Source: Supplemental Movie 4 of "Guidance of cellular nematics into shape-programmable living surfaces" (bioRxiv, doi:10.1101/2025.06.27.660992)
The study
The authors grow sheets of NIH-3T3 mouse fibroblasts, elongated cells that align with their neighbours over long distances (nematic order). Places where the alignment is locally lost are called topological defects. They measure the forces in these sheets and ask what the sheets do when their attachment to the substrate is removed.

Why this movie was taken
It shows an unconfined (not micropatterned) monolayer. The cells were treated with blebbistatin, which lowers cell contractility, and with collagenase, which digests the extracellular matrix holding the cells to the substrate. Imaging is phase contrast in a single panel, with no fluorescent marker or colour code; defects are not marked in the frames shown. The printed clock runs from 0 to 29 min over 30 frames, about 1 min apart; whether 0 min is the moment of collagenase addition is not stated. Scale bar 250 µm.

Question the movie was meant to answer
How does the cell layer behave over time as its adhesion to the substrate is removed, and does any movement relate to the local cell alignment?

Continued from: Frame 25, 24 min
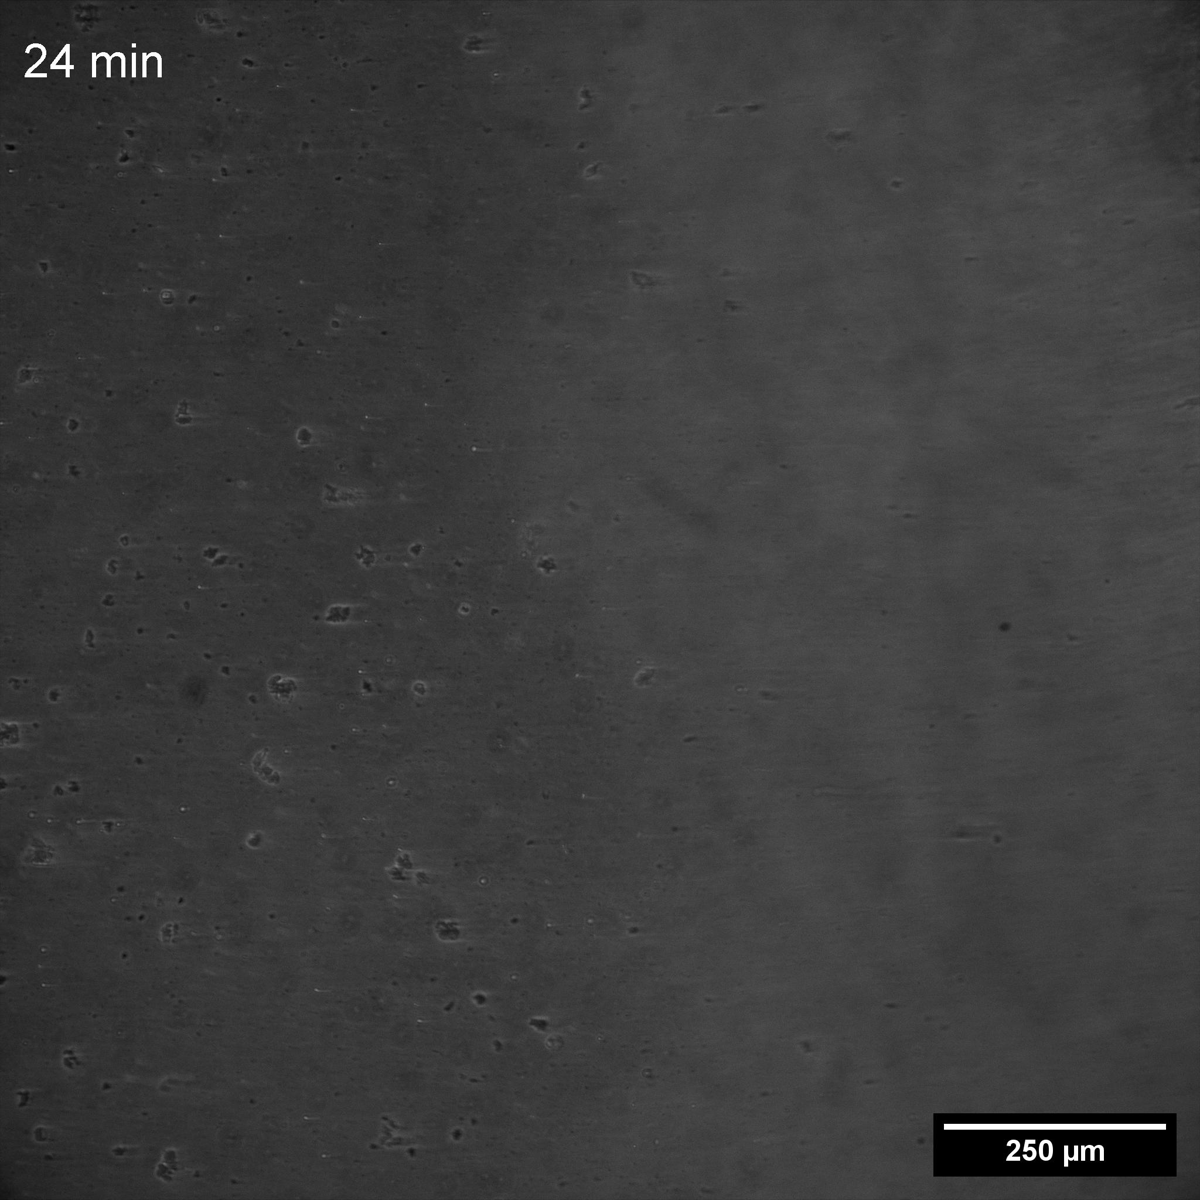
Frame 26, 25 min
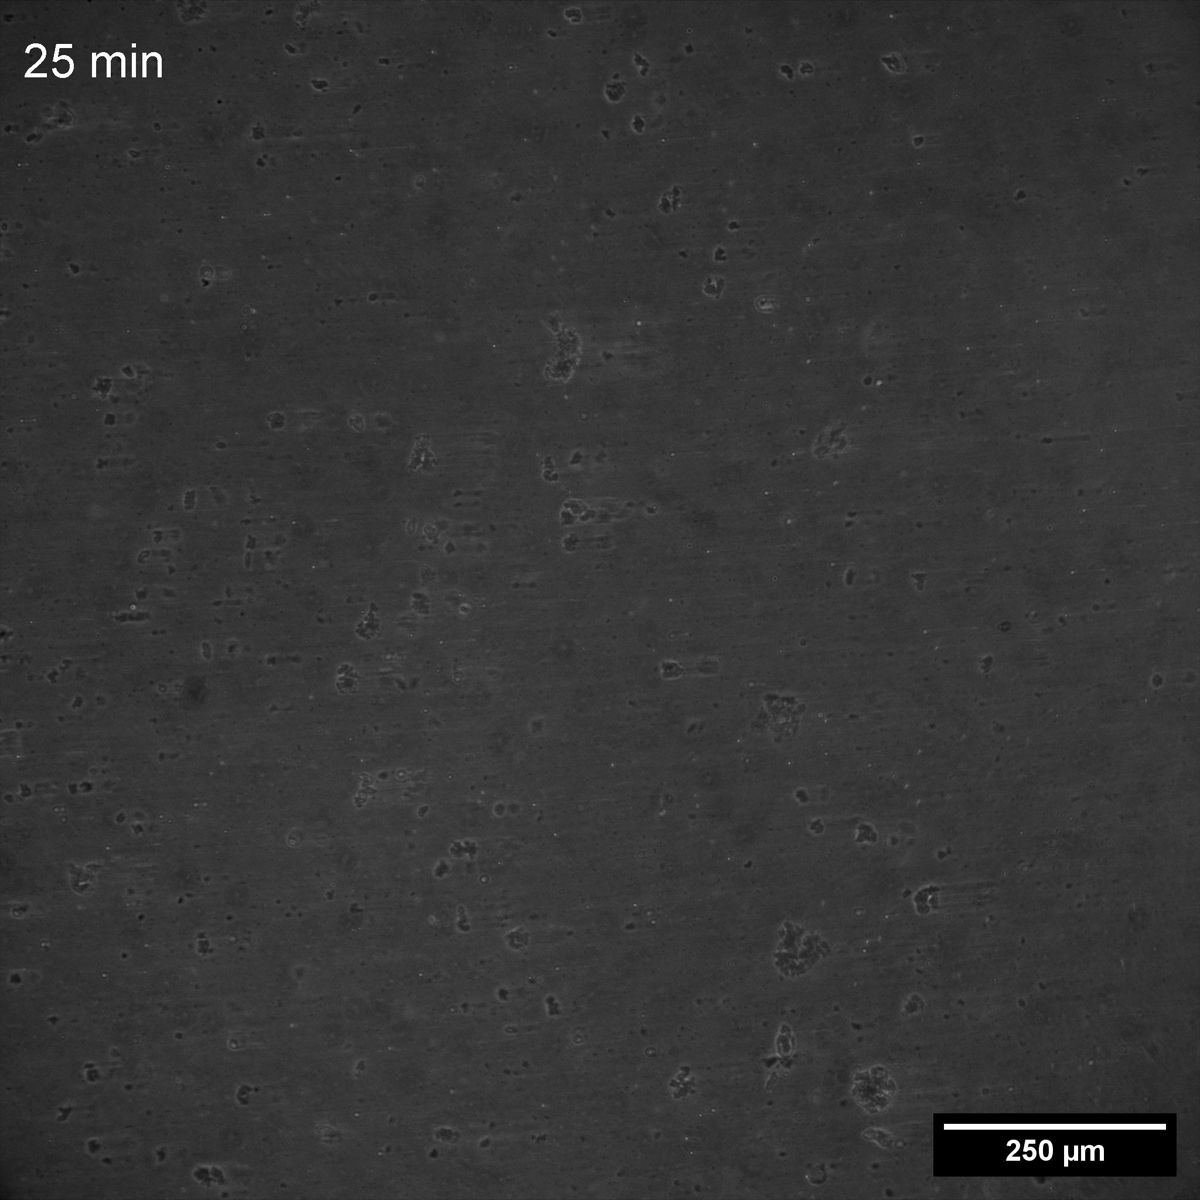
The fibroblast sheet has cleared the field completely. The diffuse haze that lay over the exit side at 24 min is gone by 25 min, and in-focus debris can now be seen right across that side. This supports the earlier guess that the haze was the lifted sheet far out of focus, so its last visible part probably withdrew in this minute. No attached cells or rounded survivors can be recognised, as expected if matrix anchorage failed across the layer while cell–cell adhesion kept it in one piece.

The earlier reading of the clumps as remnants fixed to the substrate needs weakening: most cannot be matched between the two frames, and new larger ones have appeared. They may be loose matrix or cell debris carried by flow, or the surface itself may have shifted in the field, which would add to the apparent late sheet speed. Their shared tail direction, along the exit path, fits drag by the sheet or fluid but does not separate them. Nothing here bears on alignment.

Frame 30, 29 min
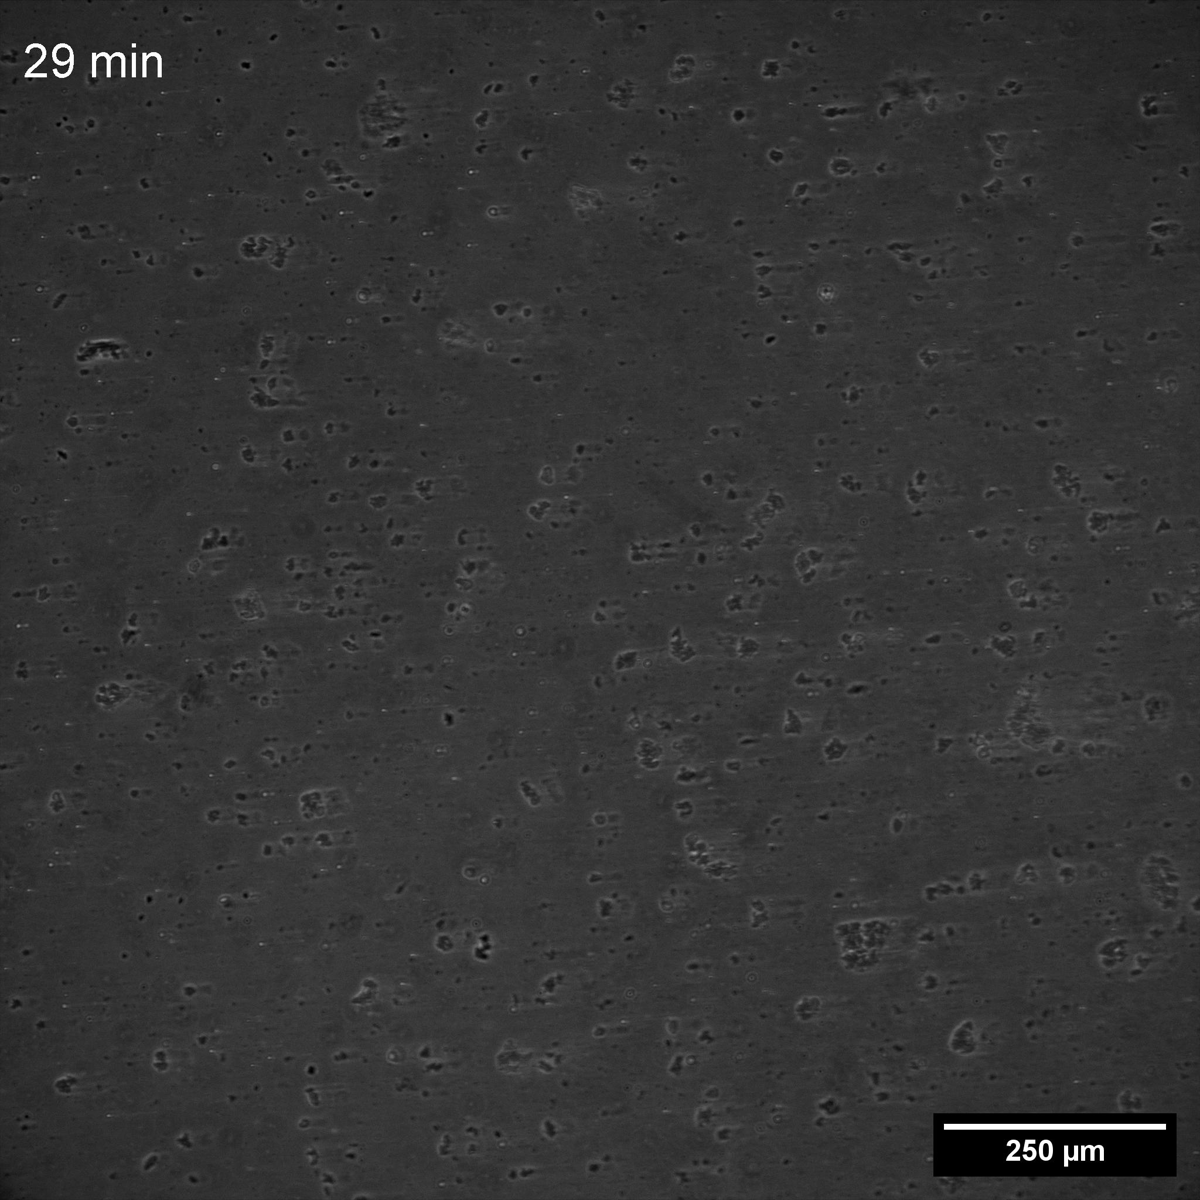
The imaged substrate stays empty of recognisable fibroblasts through 29 min: no part of the sheet returns and no single cells are left to respread. That fits a layer that departed whole, because matrix anchorage failed before cell–cell adhesion.

What collects instead is debris. Dark, irregular clumps become more numerous over these minutes and some are larger, without the smooth outlines and bright halos expected of rounded cells. They are probably torn matrix, membrane fragments or other loose material, perhaps settling or carried in from substrate outside the view. At least one curved fragment drifts in the sheet's exit direction at about 40 µm per minute, and a few others at 50 to 70, while a dark pair and a large clump barely move. That unequal motion favours fluid flow or weak sticking over bulk sliding of the surface, an option raised at 25 min, although most pieces cannot be matched between frames.

With neither cells nor defects in view, the evidence for alignment-guided motion remains the +1/2 heads, which crept head-first while the sheet was anchored and tailward as it let go, before wholesale detachment.

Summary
NIH-3T3 fibroblasts align with their neighbours and form a continuous layer. Integrins tie its actomyosin to the matrix, so the substrate normally bears much of the tension along the cells' long axes. Here collagenase should cut that anchorage while blebbistatin reduces, but may not abolish, myosin pulling.

From 0 to 16 min the sheet stayed anchored with its neighbours unchanged, but from about 5 min it slowly relaxed: the upper and central +1/2 heads crept head-first by about 5 µm, and the tissue lengthened by about 0.6% along the cell axis. At 16 min contrast and brightness fell across the whole field, probably a change in focus or light path. Within the next minute the deformation reversed. The +1/2 heads retracted tailward by about 40 µm by 19 min and 65–80 µm by 21 min, and the sheet shortened along its cells by roughly 10% while widening across them. Between 21 and 23 min the layer slid about 300–470 µm per minute in one direction, shortened, lifted and probably folded, leaving cell-free substrate. It had essentially left by 24–25 min, and only debris collected until 29 min. Matrix anchorage therefore failed before cell–cell adhesion, probably releasing stored or residual tension.

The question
The movie answers most of it. The layer relaxes slightly while anchored (about 5–16 min), contracts along its cells (16–21 min), then detaches as a connected sheet (21–25 min). Movement relates to alignment in the first two stages, with opposite signs. Head-first creep fits falling tension in an anchored layer; the authors' blebbistatin-only movie shows the same direction, 8–12 µm in about 10 min. Tailward retraction fits contraction along aligned cells once anchors go: from 16 to 19 min tissue near +1/2 heads moved about 40 µm, against 7 µm at −1/2 junctions and 8 µm far from the +1/2 heads. From 19 to 21 min this contrast weakened (about 31, 20 and 15 µm). The later one-way slide carried the defects along and probably reflects an unseen edge, sheet-wide tension or fluid flow; aligned 3T3 sheets freed at their edges also peel off whole, contracting most along the cells [PMC13274700]. In the authors' collagenase-only movie holes open within about 2 min of its clock and the sheet fractures, whereas here it leaves intact, which suggests that lower tension spares cell–cell contacts. These are single movies, and only three +1/2 heads could be followed.

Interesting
1. The sheet yielded abruptly after a long quiet period. Remaining anchors may share load until too few are left. Alternatively, collagenase may have been added late: the field-wide optical change at 16 min just before release could mark disturbance of the liquid, but this is a guess. Confidence is low, because the addition time is unknown. Logging it, and varying dose while imaging collagen, fibronectin and paxillin, would decide.

2. Spindle cells relaxed, then contracted, under the same drug. Residual tension must have survived blebbistatin, but its source is not seen: incompletely blocked myosin or elastic recoil of actin or intermediate filaments. Confidence in the reversal is high. Comparing blebbistatin doses, para-nitroblebbistatin, ROCK inhibition and actin disruption, with laser cuts along and across alignment, would separate these.

3. The upper −1/2 junction widened by about a tenth between 16 and 19 min, as if stretched by retracting neighbours, yet no hole was seen to open there. Smooth, pale patches also appeared away from −1/2 cores. The authors report that high-tension sheets usually fracture near −1/2 defects, so lower tension may have kept this site closed. Confidence is low, from one junction. Confocal imaging of membrane and N-cadherin over many defects at graded tension would test it.

